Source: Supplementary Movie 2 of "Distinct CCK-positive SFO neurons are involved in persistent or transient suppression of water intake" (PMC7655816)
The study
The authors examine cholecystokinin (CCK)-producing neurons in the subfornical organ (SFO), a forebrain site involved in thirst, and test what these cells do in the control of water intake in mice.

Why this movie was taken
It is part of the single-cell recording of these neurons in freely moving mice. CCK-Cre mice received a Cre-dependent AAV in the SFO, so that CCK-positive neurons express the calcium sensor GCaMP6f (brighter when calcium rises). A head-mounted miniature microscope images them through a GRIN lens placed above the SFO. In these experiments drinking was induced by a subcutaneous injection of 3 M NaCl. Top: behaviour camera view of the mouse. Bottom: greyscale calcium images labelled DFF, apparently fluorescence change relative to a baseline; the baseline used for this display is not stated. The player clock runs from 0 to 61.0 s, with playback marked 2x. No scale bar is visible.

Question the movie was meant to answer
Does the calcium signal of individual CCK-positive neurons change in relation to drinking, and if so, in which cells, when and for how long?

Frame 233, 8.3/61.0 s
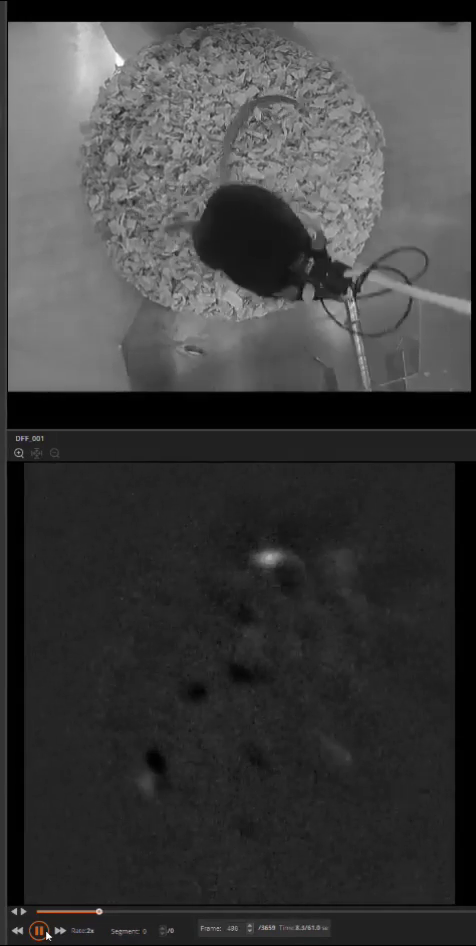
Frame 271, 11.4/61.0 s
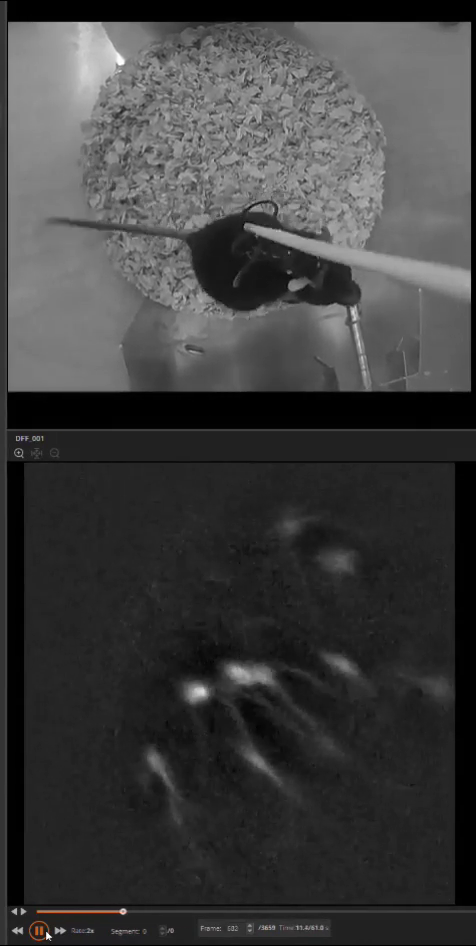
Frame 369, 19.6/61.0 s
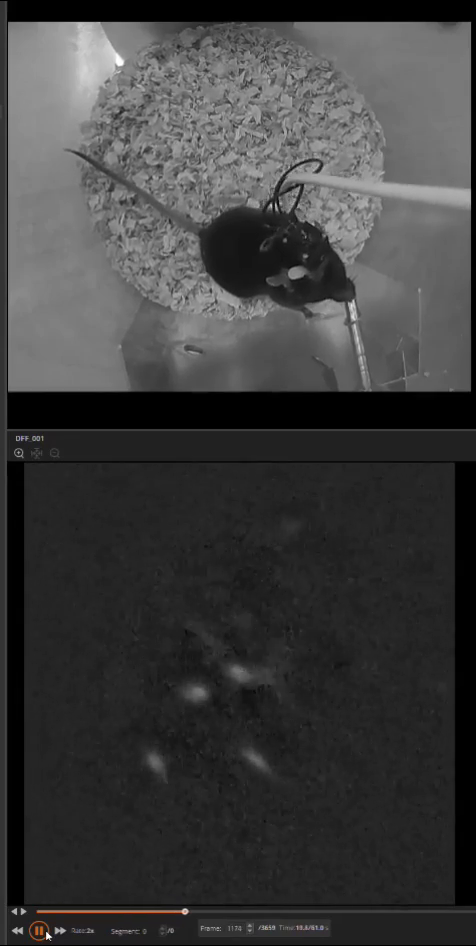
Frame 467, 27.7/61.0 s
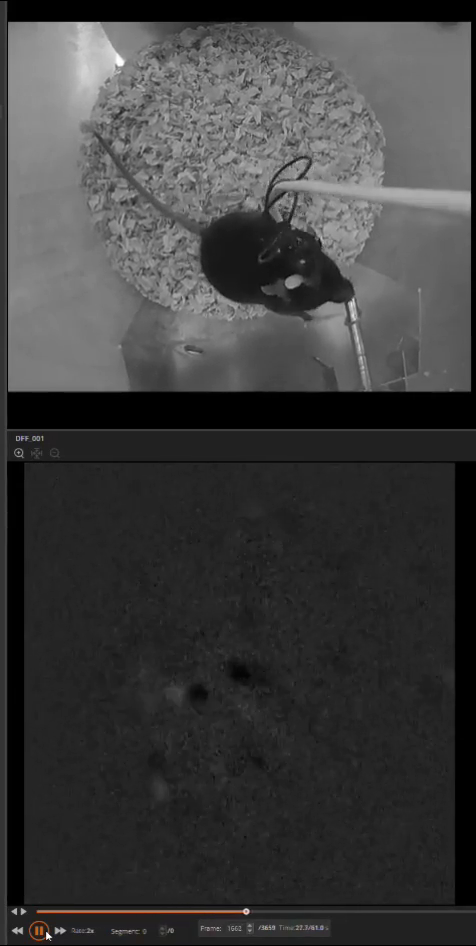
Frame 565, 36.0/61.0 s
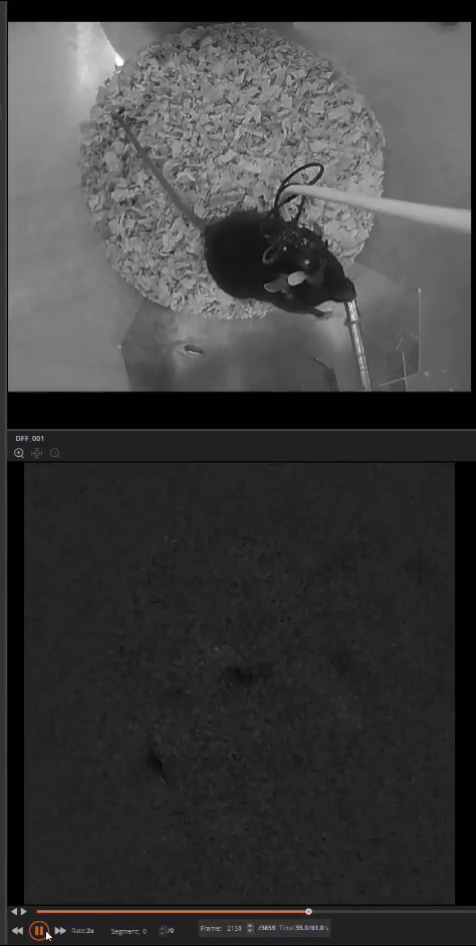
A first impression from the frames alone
The core group switches on about 2 s after tube arrival on all three visits. Seen: the core stays below baseline after the snout reaches the tip (about 8.3, 27.2 and 48.3 s), then rises with its processes lit at about 10.7, 29.3 and 50.5 s, a lag of 2.1-2.3 s each time. Known: GCaMP6f reports strong spiking within a few hundred milliseconds, so the sensor does not explain the lag, and blood dilution would be slower. Inference: the cells may wait for accumulated licks, swallowing, throat filling or a polysynaptic relay rather than tube contact itself. Three similar lags are suggestive, but lick onset cannot be seen and the mouse may simply start drinking late.

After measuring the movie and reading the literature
Thirst-centre cells light up after spout arrival
On three of three visits to a water spout, the same four spots of calcium signal in one mouse's thirst centre lit up together one to two seconds after the nose came close, but the film cannot show whether the brain was slow, the mouse was slow to start drinking, or the two videos were slightly out of step.

What is untested comes first: there is no lick record, no independent check of the timing between the two panels, and no empty-spout film. The cause of the interval described here cannot be decided from this movie.

What is seen: a salt-loaded mouse goes to a water spout three times. Four core cells stay near their floor after the snout comes close and then rise together, in 12 of 12 cell-visits. Measured from loose proximity (8.5, 27.25, 48.25 s), the lags are 1.8-2.2 s; with a foot-of-rise criterion they are 1.6-1.75 s. The rises are large and shrink from visit to visit (79, 50, 37 grey levels). Three other cells join on 2 of 3 visits each, and two top spots light before or at arrival.

The fixed 2 s is fragile. It holds when arrival means coming within 9-20 px of the tip (range of lags 0.12-0.17 s). At 8 px the first visit falls to 1.4 s, and at 4 px the lags are 1.05, 1.25 and 1.55 s; by strong tip darkening they are 0.06-1.08 s. Equality of the lags is not significant (P = 0.18), and one of three brief withdrawals is followed by no burst.

The most likely reading is behavioural: the mouse arrives, settles its mouth over the tip and then drinks, with the cells firing near true intake. Close views fit this, and the paper's average begins about half a second before its first-intake line, although the scoring of that line is not stated in the Methods passage read. Against it, tighter contact measures give more scattered lags than loose proximity.

A panel offset remains possible: loose proximity gives a near-constant lag in a composited film. The panels start within 0.2 s and stop together, and Methods mention synchronisation; my motion test was uninformative. A neural counting delay is neither shown nor excluded.

The authors already describe near-simultaneous and 10-20 s late responses and repeated responses in this movie. Fig. 3, Fig. 6 and Supplementary Figs 4 and 7 align to one onset and do not show the arrival interval. PMC8601670 separates cue, arrival and drinking in related neurons. What is new is small: an arrival-to-activity interval in three visits of one mouse. A lick sensor on the microscope clock would settle it.

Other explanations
1) Panels out of step by up to about 2 s (about 22%). For: near-fixed lag from loose proximity; the film is a composite; Fig. 6c shows almost no lag. Against: panels start within about 0.2 s and stop together; Methods say the camera was used to synchronise with calcium recording. Motion-residual test: r 0.13-0.18, below the null, without a positive control, so uninformative.
2) Genuine neural delay from licks, swallows, throat filling or a relay (about 15%). For: 12 of 12 ROI-visits rise late. Against: lag depends on the contact criterion, equality P = 0.18 and one return with no burst, no lag in Fig. 6c.
3) Chance bursts while at the spout (about 2%). Against: joint rises on 3 of 3 visits, none of this size in the first 8.5 s away from it.
4) Sensor or display artefact (under 1%). Against: discrete cells with processes, flat background, decay time constant 1.2-1.3 s.

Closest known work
Nearest opened: PMC7655816 (source; passages and figures listed). Same cells and movie, repeated responses at drinking, lag to intake discussed (near zero, or 10-20 s). Left as new: only the interval from spout arrival in three visits of one film, with cause unknown.
PMC8601670 (opened, passages): sorts trials by time from water-bowl placement to drinking onset and separates pre-ingestive from ingestive responses, including SFO neurons projecting to the supraoptic nucleus; photometry, other cells.
PMC6014472 (review; opened, passages): preabsorptive oropharyngeal and gut signals; no CCK-cell latency in those passages.
PMC13648541 (preprint; opened, passages): oral passage of water, not licking or swallowing alone, inhibits MnPO thirst neurons in rats; opposite sign.
PMC10952698 (abstract only, not opened): parabrachial oxytocin-receptor neurons and fluid satiation.
Searches covered titles and abstracts in PMC only.

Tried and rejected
Panel offset from head motion against calcium residuals: nothing above null, no positive control. 
Cross-correlation of snout proximity with core rise: weak hump, r 0.15 at 1.5 s. 
Equality of lags by circular shift: P = 0.18. 
Contact-criterion sweep: the fixed 2 s fails at 8 px and closer. 
Matching the movie to Fig. 6c: only about 10 s precede the first rise and the figure pools two mice; no match established. 
Licks in snout crops: not visible.

